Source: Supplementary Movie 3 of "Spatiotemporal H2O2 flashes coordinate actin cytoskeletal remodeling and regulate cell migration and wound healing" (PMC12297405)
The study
The authors use human epithelial cell lines with or without DUOX2, an NADPH oxidase that makes H2O2, and film where the enzyme and H2O2 are found, testing what they do in cell protrusions, migration and wound closure.

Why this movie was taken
It is part of the checks on the H2O2 sensor. The cells are NCI-H661 lung epithelial cells expressing wild-type DUOX2 (with its partner DUOXA2) and HyPer7-MEM, a fluorescent H2O2 sensor with a membrane-targeting tail. Left: fluorescence excited at 488 nm alone. Right: the ratio of the two excitation channels (labelled 405/488nm in the frames; the legend and methods say 488 divided by 405). Both are heatmaps, red high to blue low; a higher 488/405 ratio reports more oxidised sensor. Spinning disk confocal, one image every 2 min; printed clock 2 to 58 min. The legend mentions no added stimulus. Scale bar 10 µm.

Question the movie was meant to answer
How does the pattern of signal in the 488 nm channel alone compare with that in the ratio image, across the cell and over time?

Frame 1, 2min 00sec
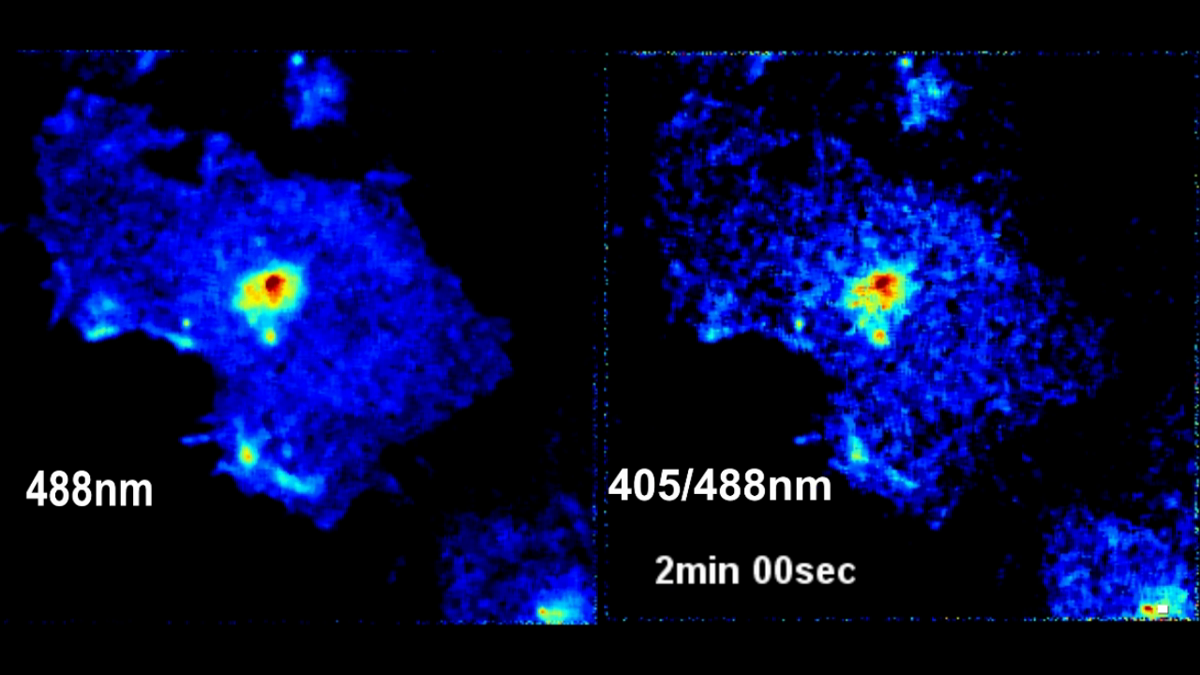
This spread lung epithelial cell appears to hold oxidised H2O2 sensor unevenly, most strongly in a compact central spot and in patches along its concave margin and the tip of the adjoining lobe. The broad lamella on the opposite side reads low.

DUOX2, which needs DUOXA2 to leave the ER and reach the plasma membrane (PMC11555622), belongs to enzymes known to pass electrons from NADPH across the membrane to oxygen under calcium control, releasing H2O2 on the outer or luminal face (PMC7794343). Some H2O2 re-enters the cell, where peroxiredoxins limit its spread. HyPer7's OxyR-derived domain then forms a disulfide, raising 488-excited and lowering 405-excited fluorescence; thioredoxin reverses this (shown in yeast, PMC8148214).

The 488 signal alone mixes oxidation with the amount of sensor, so crowded or folded membrane could mimic H2O2. The ratio should largely cancel that amount, and the movie tests whether the same places still stand out. Here they do: the central spot, the edge patches and a neighbouring cell's hot spot recur in the ratio, though it is grainier. That match fits the legend's 488/405. However, within the main cell the ratio rises almost in step with 488 (correlation about 0.9). Either oxidation is highest where sensor is densest, or a weak 405 signal leaves sensor amount only partly cancelled.

The central spot is probably perinuclear Golgi or endosomal membrane, but no organelle marker confirms it. With no stimulus mentioned, this is presumably basal signalling; one frame cannot show whether it is steady.

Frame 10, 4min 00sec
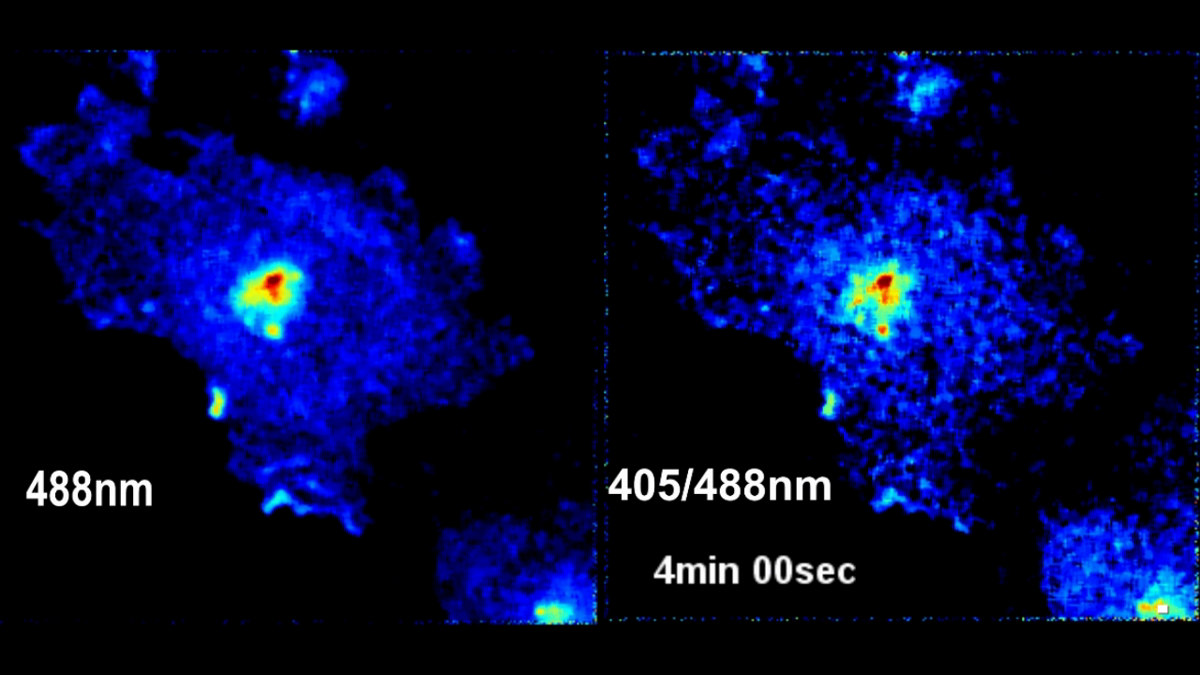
The cell's edge signal turns over within two minutes, while its central pool holds. The patches along the concave margin have largely faded, and a short, intense bar has appeared farther along that margin, near the base of the lobe. The lobe tip now carries curved ridges where it had a compact spot and band, which suggests membrane ruffling. The cell also pulls in between this lobe and the pointed lamella opposite, so its edges are actively remodelling.

The bar stands out in both the 488 signal and the ratio, favouring real local oxidation, perhaps from DUOX2 at the edge. The ridges are dimmer than the bar in both views. Each keeps about four-fifths of its 488 level in the ratio, less than the central pool does, so folded membrane probably supplies a similar share of the 488 signal at both. Movement between the two exposures could also lower the ratio at such thin structures.

The central spot and its small satellite barely change, fitting a stable perinuclear membrane compartment. Whether the edge patches moved or faded and formed anew cannot be resolved at this interval.

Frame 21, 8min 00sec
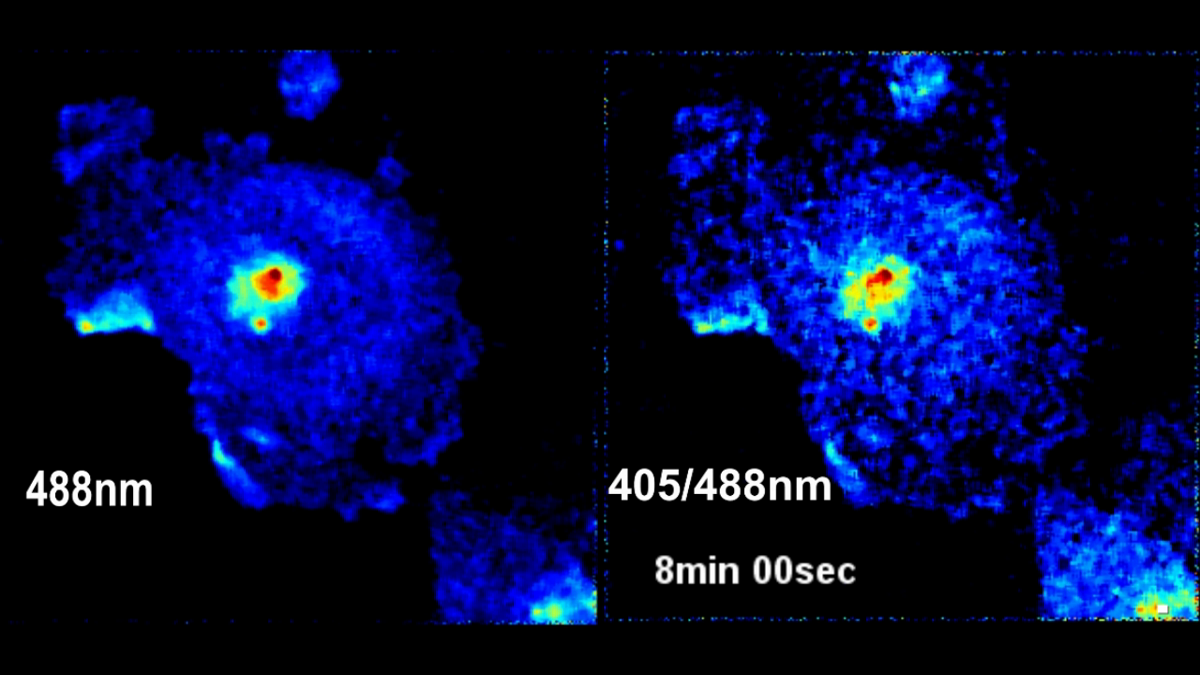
The cell shifts its protrusions over these four minutes, and raised sensor signal appears at newly active parts of the edge. The pointed lamella has withdrawn, while membrane has spread into the notch between it and the lobe, reversing the earlier retraction there. Rac-driven actin assembly and myosin contraction probably underlie this exchange, though neither is labelled.

The short bar and lobe-tip ridges are gone. A curved band now lines the lobe's flank, and a stronger band occupies the edge of the arm at the far end of the concave margin, which was dim at 4 min. Edge signal is therefore transient and can build within four minutes. Both bands recur in the ratio, consistent with local oxidation, perhaps from DUOX2. However, the arm band's corners stand out less there, so dense or folded membrane probably contributes at 488.

The neighbour's body is about half as bright as the main cell's cytoplasm at 488 but about 1.4 times as high in the ratio. Less sensor alone would not raise the ratio, so this neighbour may be more oxidised; its weak 405 signal or uneven illumination near the field's edge could also mislead. The central pool and satellite persist.

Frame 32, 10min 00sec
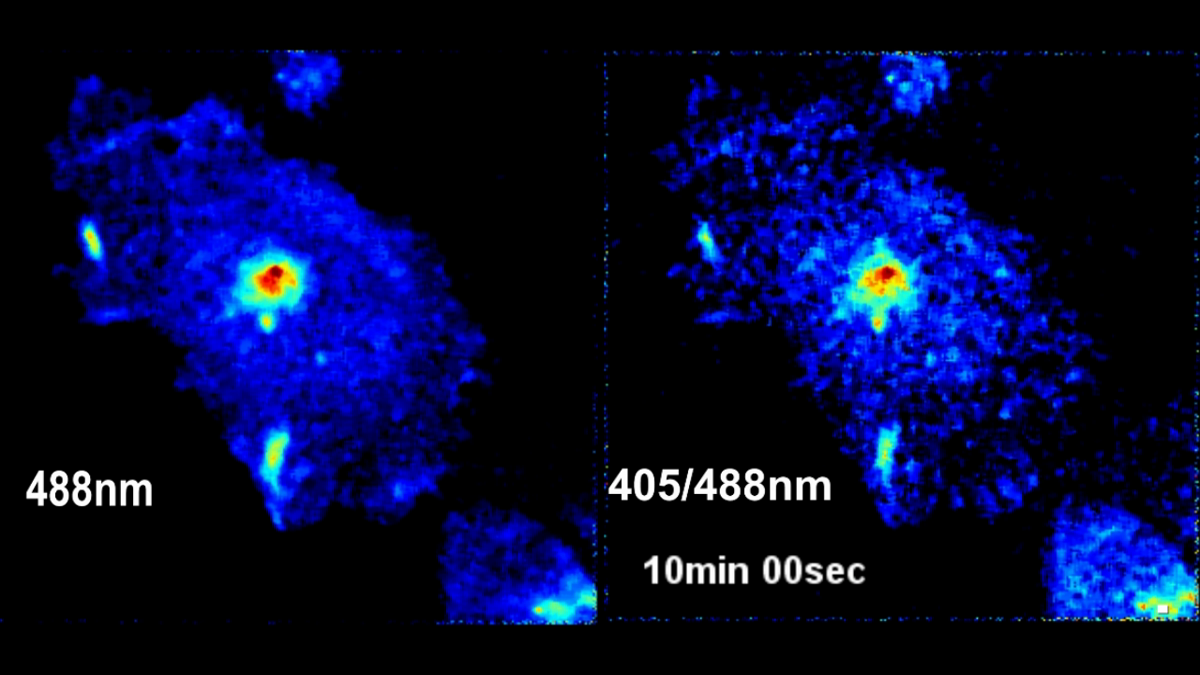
The cell is dismantling one set of edge signals and building another while reshaping itself. It has spread membrane beside the arm, along the side facing away from the concave margin, and drawn back the neighbouring rounded edge of its body. The lobe has narrowed to a point as its flank retracted.

The arm's strong band has faded to a weak rim in both views, and a compact bar now lies near the arm's outer margin. In the lobe, the curved flank band has given way to a stronger bar set farther inward. This could be a ruffle carried back with the retracting edge, or a new site; two-minute sampling cannot tell.

Both bars persist in the ratio, which supports local oxidation, but the arm bar weakens there more than the central pool does, so folded membrane probably adds to its 488 signal. The ridge crossing the arm likewise breaks up in the ratio. The central pool holds while its satellite dims in both views, so this compartment is not entirely static.

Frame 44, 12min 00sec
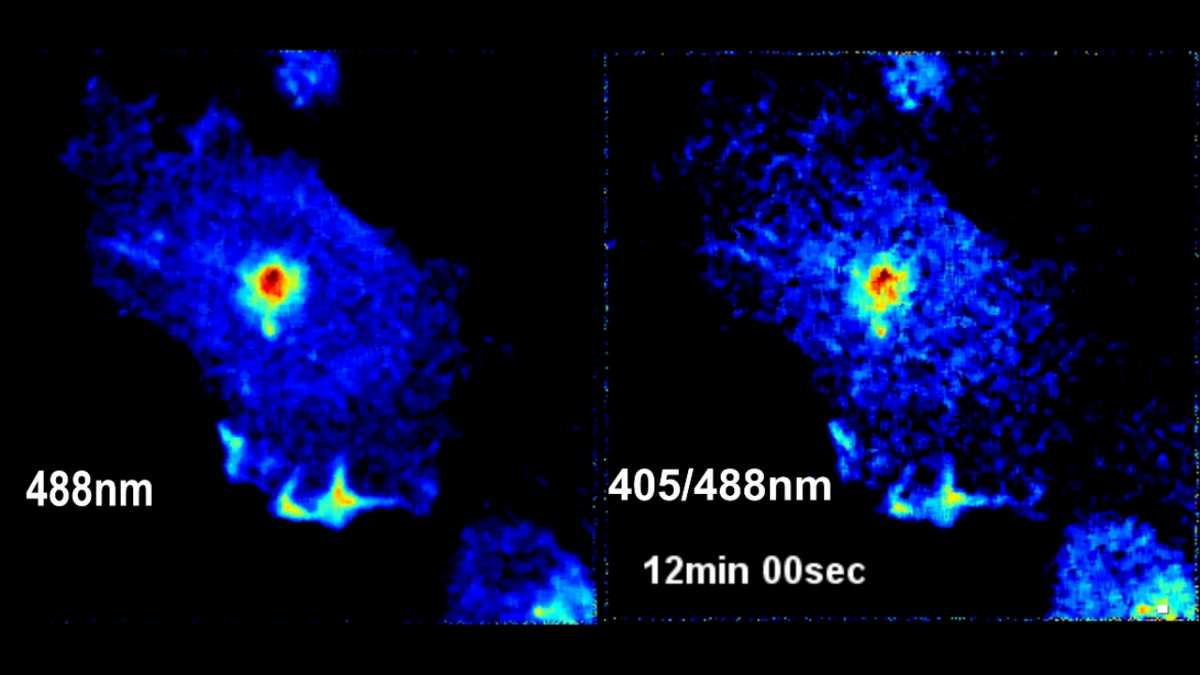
The cell has shifted its edge activity from the arm to the lobe. The lobe's pointed end has broadened into a front that fills the gap to its neighbouring corner, and its flank has pushed into the concave space. Both advanced edges now carry raised sensor signal, while the arm has lost its bar and drawn its outer margin back. Protrusion and signal therefore coincide here, but two-minute sampling cannot show which came first.

The front's band and flank patch recur in the ratio, so local oxidation probably contributes, possibly from DUOX2 there. The band is thinner and less intense relative to the central pool than at 488, and its inward-tapering spikes look like ruffles, so folded membrane probably adds to the 488 signal. Lipid-anchored sensor would be expected to diffuse away from a brief pulse, so such a sharp band suggests either continuing local oxidation or sensor concentrated in folds. The central pool persists.

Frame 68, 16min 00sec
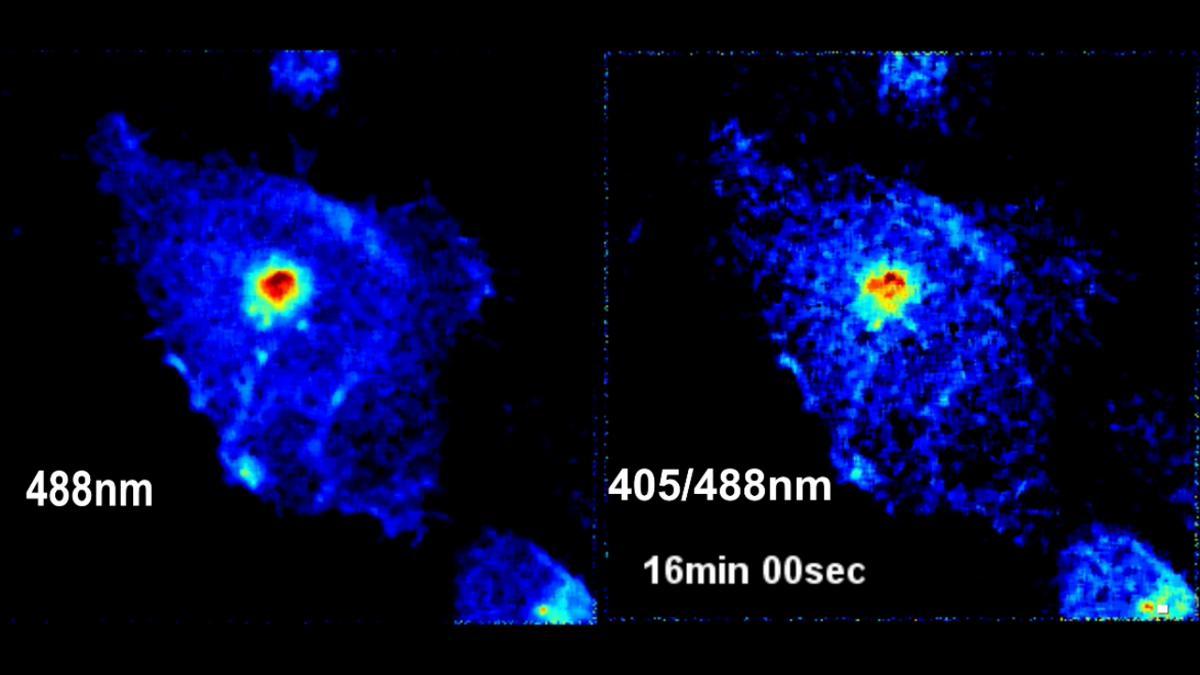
The cell ends one burst of edge activity and spreads elsewhere without a comparable signal. By 14 min the lobe's front band had dimmed and its flank patch had swelled into a wedge; by 16 min little but a small spot remained there. At its peak the wedge rivalled the central pool at 488 but fell clearly below it in the ratio. Oxidation probably rose there, perhaps from DUOX2, but piled-up membrane likely exaggerated it at 488.

Thin streaks now run from the lobe toward the cell centre. They look broken in the grainier ratio but lose little of their modest level there, so unlike the wedge they are not strongly exaggerated at 488. Their shape suggests membrane folds or ruffles, perhaps moving rearward.

Meanwhile the arm shrinks to a narrow stub, the concave margin partly fills and straightens, and membrane spreads on the opposite side, mostly by 14 min. That new lamella stays mostly dim in both views, so the coincidence of protrusion and signal at 12 min is not general; strong signal may mark ruffling more than spreading. The central pool persists, with its satellite now drawn against it.

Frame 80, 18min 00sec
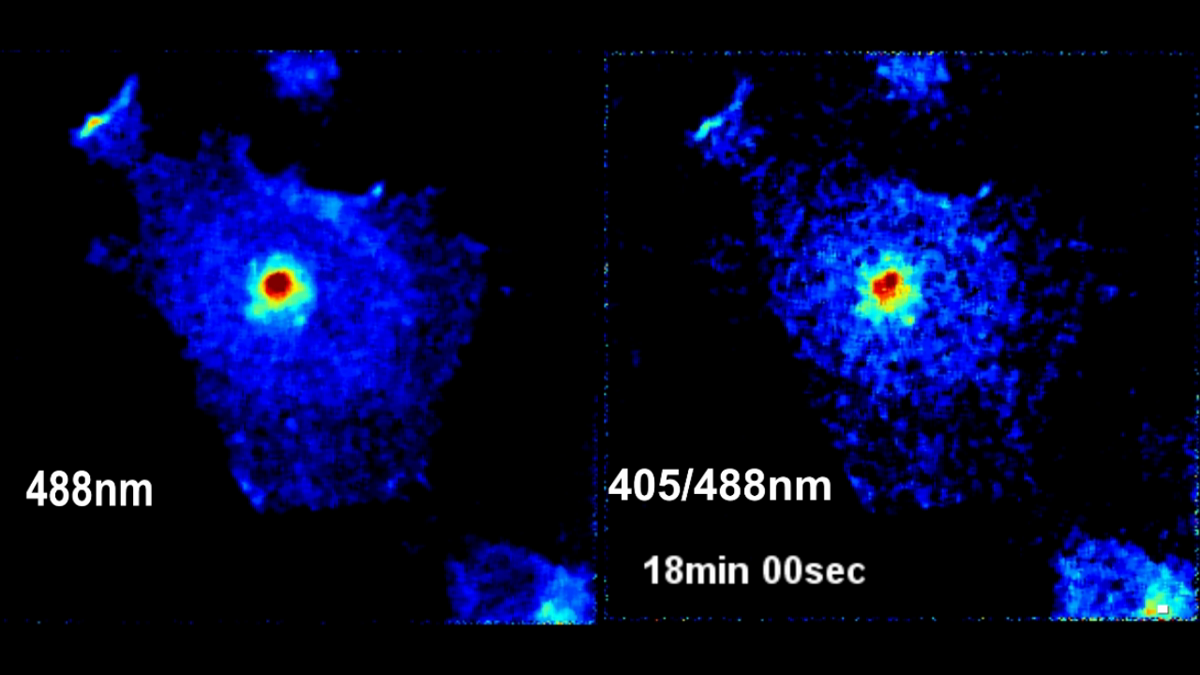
The cell moves its edge activity back from the lobe to the arm within two minutes. The stub has reopened into a small fan, and a sharp, oblique sensor band now lines its outer edge, while the lobe's spot and inward streaks have nearly vanished and its front has pulled back. Such rapid loss suits ruffles flattening out, with any oxidised sensor diffusing away or being reduced.

The arm's band reaches roughly seven-tenths of the central pool's displayed peak at 488 but only about half in the ratio. Local oxidation probably contributes, perhaps from DUOX2, but folded or crowded membrane likely supplies much of the 488 peak. Here the signal does accompany renewed spreading, unlike in the dim lamella at 16 min, so it may mark a particular kind of protrusion, such as a ruffling one.

On the side away from the concave margin, the edge has formed a shallow notch with a small bright point at one end, present in both views. The central pool becomes more compact but persists.

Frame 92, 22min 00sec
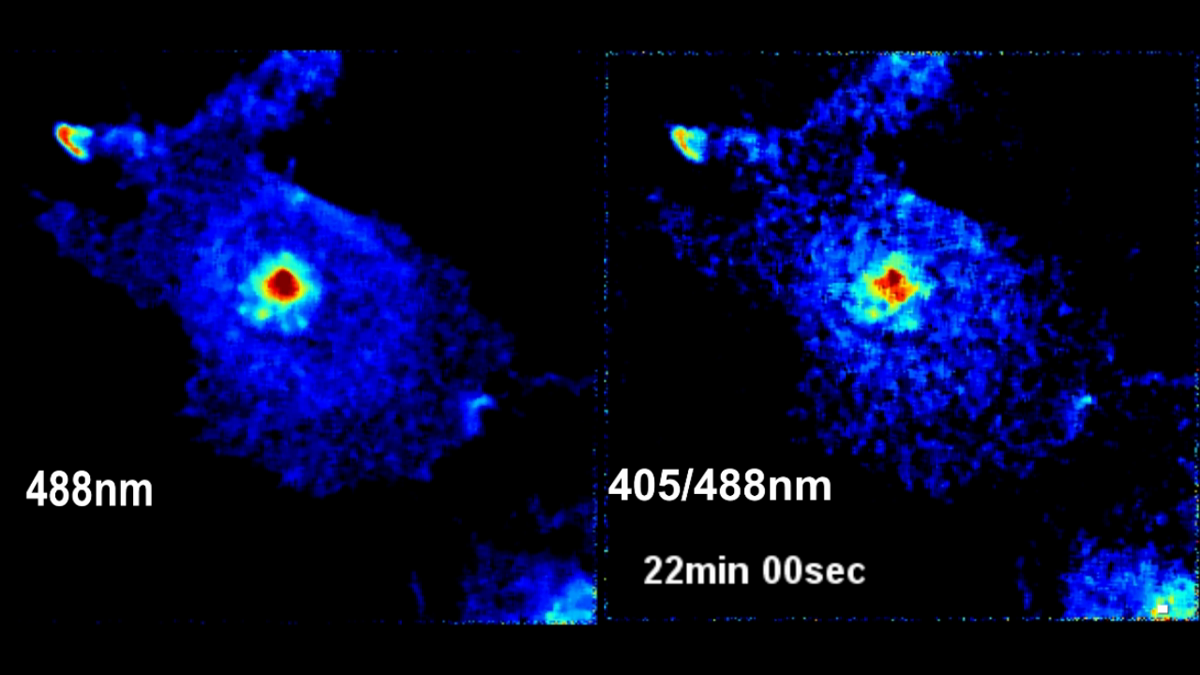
The cell concentrates oxidised sensor at the tip of a slender process while spreading dim membrane around the arm. The small fan has become a thin process ending in a compact, intense cap, and broader membrane now extends along the concave side and toward the cell or cell part beyond the arm. Those two regions look continuous, but the sensor cannot distinguish contact or overlap from a single cell.

The cap reaches nearly the central pool's level at 488. It remains below the pool in the ratio but is much stronger there than the band at 18 min, making a real rise in oxidation likely, perhaps from DUOX2; folded membrane probably still adds to the 488 peak. The new lamellae stay dim, so spreading alone does not bring high signal.

Elsewhere the lobe's corner pulls back, the opposite notch straightens and loses its bright point, and another edge gains a small spot in both views. The central pool persists, with a satellite again visible beside it.

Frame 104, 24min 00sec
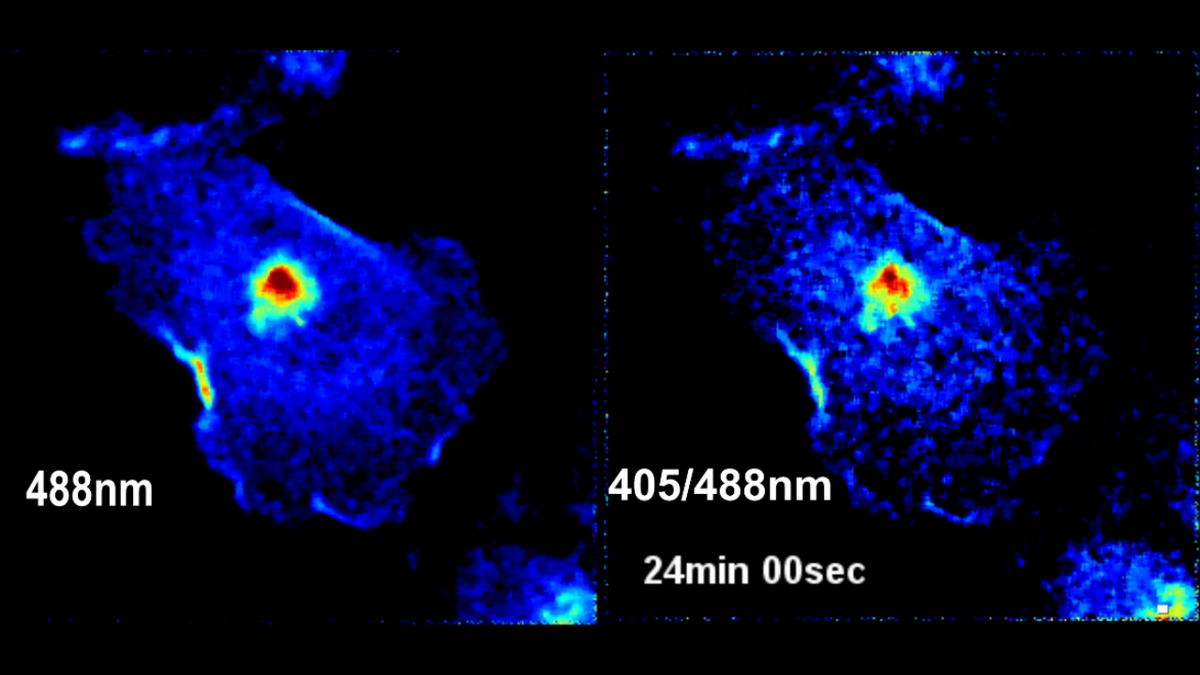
The cell drops the cap on its slender process and builds a new edge band on the flank along the concave margin, all within two minutes. The process remains as a dim, patchy strand, and thin membrane now fills the space beside it, so the cap's signal vanished without the process fully retracting.

The new bar follows a flank that has mostly bulged outward; only its end nearer the broad end lies where a small projection drew in. Dim membrane also advances beyond the bar and at the broad end, where a fainter crescent lines the new front. Strong signal thus accompanies only part of this advance, and ruffling or edge folding there is probable. The bar recurs in the ratio but falls further below the central pool than at 488, so local oxidation, perhaps from DUOX2, and extra membrane probably both contribute.

The bridge toward the cell beyond the arm has thinned to a gap. This favours transient contact or overlap between two cells, though a faint tether could escape detection. The central pool persists, with a broader halo.

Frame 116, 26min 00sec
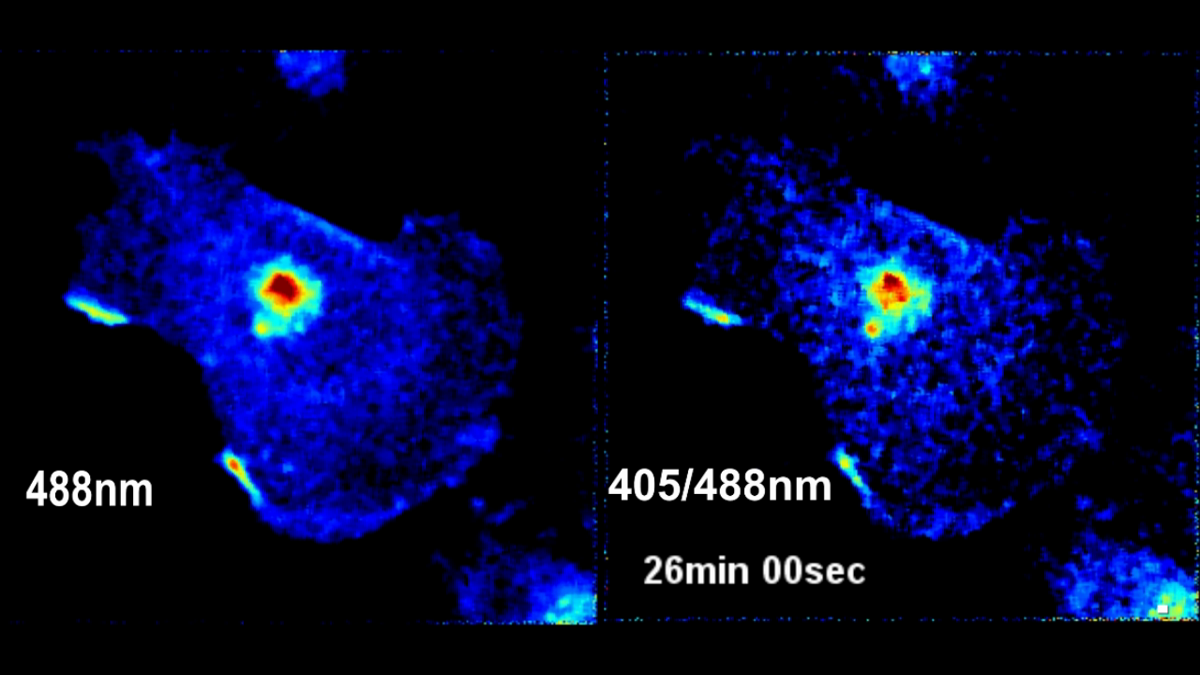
The cell replaces its single flank band with two bars at opposite ends of the concave margin, while the edge between them goes dim and draws in to a smooth arc. That shape suggests contractile tension between two anchored corners, though adhesions are not labelled. Two-minute sampling cannot show whether the old band split or two new sites arose.

The bar at the arm caps a corner that has just advanced and is about as strong in the ratio as at 488, so local oxidation, perhaps from DUOX2, is well supported there. The bar nearer the broad end lies on an edge that has not advanced and drops in the ratio, so folded membrane probably adds more to its 488 signal.

The slender process has merged into a ragged, dim lamella, and the broad end has rounded out toward the neighbour as its crescent dissolved, again spreading without strong signal. The central pool persists, and its satellite sharpens in both views.

